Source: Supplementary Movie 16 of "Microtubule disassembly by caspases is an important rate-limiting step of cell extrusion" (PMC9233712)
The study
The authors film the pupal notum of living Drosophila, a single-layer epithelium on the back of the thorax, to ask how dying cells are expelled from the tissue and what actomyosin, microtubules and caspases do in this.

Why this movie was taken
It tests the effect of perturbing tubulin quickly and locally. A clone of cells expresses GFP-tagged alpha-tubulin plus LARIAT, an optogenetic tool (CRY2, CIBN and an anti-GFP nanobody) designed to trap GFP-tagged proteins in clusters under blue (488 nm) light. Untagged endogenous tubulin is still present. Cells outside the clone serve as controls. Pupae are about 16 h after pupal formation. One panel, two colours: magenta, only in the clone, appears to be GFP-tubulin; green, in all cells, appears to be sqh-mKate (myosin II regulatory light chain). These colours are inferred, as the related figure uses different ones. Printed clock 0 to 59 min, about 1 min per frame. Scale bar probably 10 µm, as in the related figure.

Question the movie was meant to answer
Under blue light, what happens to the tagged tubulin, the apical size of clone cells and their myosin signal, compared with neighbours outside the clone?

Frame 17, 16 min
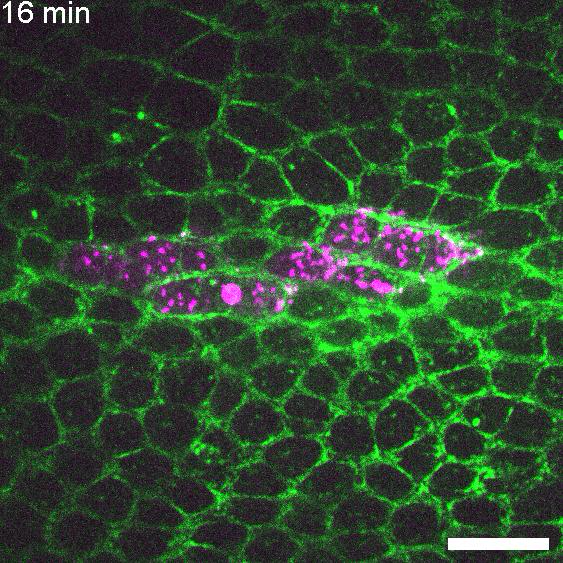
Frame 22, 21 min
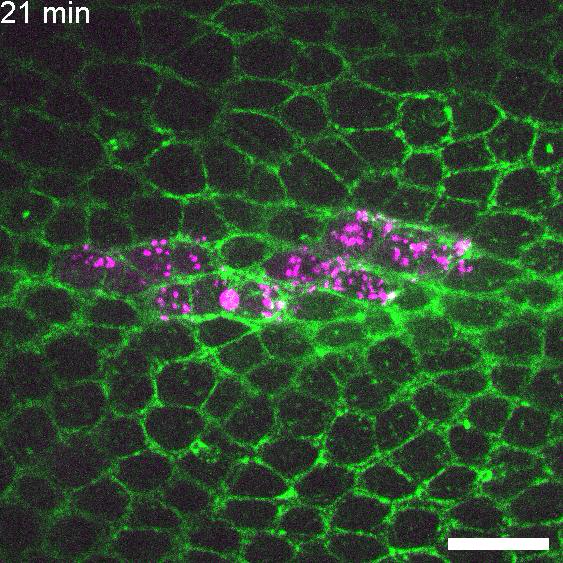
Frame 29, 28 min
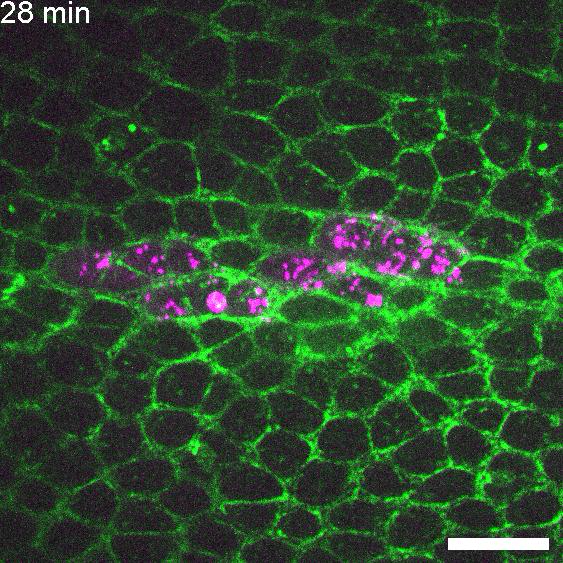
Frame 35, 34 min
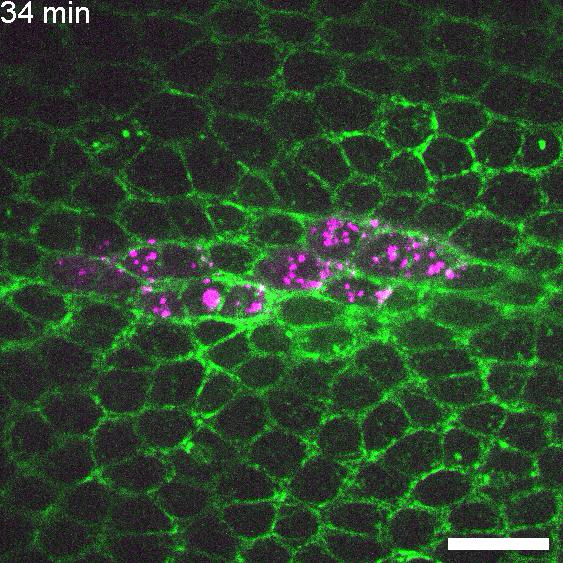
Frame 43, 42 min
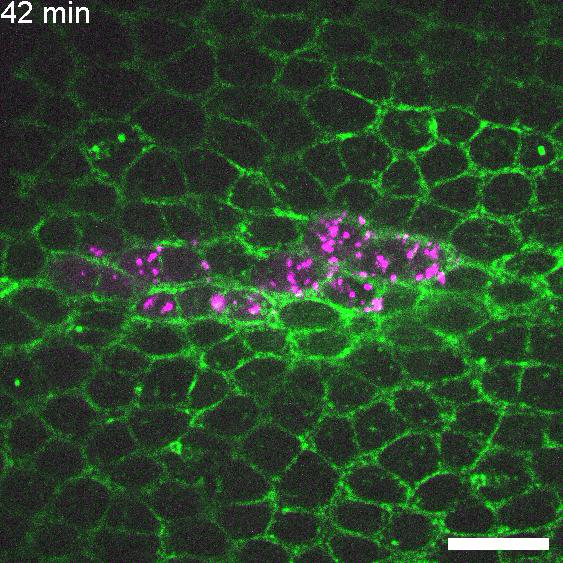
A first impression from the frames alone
Delayed, one-directional narrowing of part of the clone after tubulin trapping. Seen in frames: clustering plateaus within about 7-8 min, but the lower row holds near 60 µm² until about 15 min and then falls to about 41 by the end. It loses width and keeps its length. The far-end cells and one upper cell carry clusters without shrinking. Established: microtubules can support apical area, and actomyosin supplies the shrinking force. Inference: the lag could be slow loss of the untagged network as tagged subunits are sequestered, or a loss of resistance that lets existing anisotropic tension flatten the cells. No sustained clone-specific myosin rise accompanies the loss, which fits lost resistance better than added contraction. Unlabelled cells beneath one end of the row also shrink, so local tissue mechanics or depth could explain part of it.

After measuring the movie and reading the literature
Three tubulin-trapped cells narrow, cause and delay unproven
In one marked patch of fly tissue, a row of three cells with light-trapped tubulin became about a third narrower in an hour while keeping its length, but it began within minutes, most of the other marked cells did not do this, and some unmarked cells did.

The controls that would show cause are missing: no unlit clone, no cytoplasmic-GFP LARIAT clone and no stack is supplied. What follows concerns one clone in one pupa.

One row of three clone cells does narrow. Its area falls from about 60 to 41 µm² and its height by a third, while its length hardly changes; ridge-to-ridge myosin distances agree. None of 70 overlapping triplets of unlabelled cells shrank as much, though the row was chosen after looking.

The delay does not stand. An onset near 5 min (0-9) fits clearly better than one at 15 min, by which time the row is at about 0.92. The three cells start at different times. Clusters form within minutes but diffuse GFP falls for about half an hour (bleaching not separated), so no separate lag is needed.

Whether trapped tubulin causes the narrowing is open. The paper supports a mean effect: perimeters dip about 3% at 20 min, which clustered cytoplasmic GFP does not reproduce (Fig. 5k), and sirTubulin drops slightly at 20-30 min. Here the clone ends at 0.85 of its area against 0.99 for controls. Against this, 8 of 12 clone cells lose less than 20% of their height. The nine clone cells outside the row show no perimeter dip at 20 min (1.012, controls 0.994). Ten of 76 unlabelled cells end below 0.8 of their area, and four of those narrow at constant length. Two unlabelled cells touching the row lose 33-40% (one first outline doubtful). Clone cells do not differ from the 19 unlabelled cells of the same band (p=0.22).

The myosin argument is weaker than stated. There is no sustained rise, but the row's rim brightens by about 20% near 20 min and then falls below its start. Crowded membranes, the neighbours' cortex or GFP bleed could do that. A change in depth is also not excluded: a boundary inside the row sharpens near frame 20.

The direction agrees with the paper's reduced-resting-area model, where shrinking cells become less round (Fig. 2h), but the one natural extrusion measured shortened before thinning.

Verdict: a real narrowing of three cells that begins early. It may be a strong instance of the paper's reported effect or ordinary midline remodelling; the movie cannot separate them. New in print would be only the direction and the persistence to 59 min in this row.

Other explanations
1. Ordinary remodelling of the midline band, with the row carried along or varying on its own (about 35%). For: 10 of 76 unlabelled cells end below 0.8, 4 of them narrowing at constant length; unlabelled cells at y 260-310 have median area 0.83 and height 0.87, n=5; n1, n2 and n8 at 0.60-0.67; whole-field strain -5% across, 0% along. Against: 0 of 70 triplets match the row; strain from cell centroids just below is only -3.5% and above 0% across. The flanking rows approach by 2.4 µm, more than the row's own 1.4 µm, so cells between also lose width.
2. Depth or tilt change (about 15%). For: no junction marker; the left/middle boundary is hardly visible at frames 13-16 and clear from 20. Against: row sharpness nearly flat until about 50 min; flanking cell centroids move closer.
3. Myosin contraction of the row (about 5%). For: transient rim rise of about 20%, though crowded membranes, neighbours' cortex or GFP bleed could give it. Against: narrowing continues as the rim falls below its start; paper reports no clear MyoII change.
4. Early extrusion or another cause (about 5%). No row cell is lost by 59 min.
The 'slow loss of untagged network explains the lag' idea has little lag left to explain; gradual depletion remains possible.

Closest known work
Nearest: PMC9233712 (source; opened by passages, figures and supplements viewed): same experiment and movie, average area loss without clear MyoII change. Left as new: only that one row of three cells loses width at constant length and is still narrow at 59 min. PMC11014958 (opened, passages): pupal wing, planar microtubules drive P/D elongation and actomyosin limits length and narrows cells; other tissue, and misoriented microtubules shorten cells. PMC2831062 (opened, passages): spastin changes the photoreceptor apical domain, a slow genetic effect. PMC6406598 (abstract only): LARIAT in S2 cells. PMC7809799 (abstract only): microtubule-LUZP1 promotes apical constriction, opposite sign.

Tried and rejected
Automatic track of the right cell and first whole-row mask collapsed late; their end values for the row are discarded, but the a check clone rank tests still include that faulty value and were not rerun. A 15-min onset fits worse. Drift of about 25 px removed. No repeated or spliced frames among those sampled. First segmentation of movie 11 oversegmented. Natural extrusion as precedent for width-only loss failed in the 1 cell measured. Movies 2, 14 and 15 viewed only by eye; movie 17 opened, not analysed.

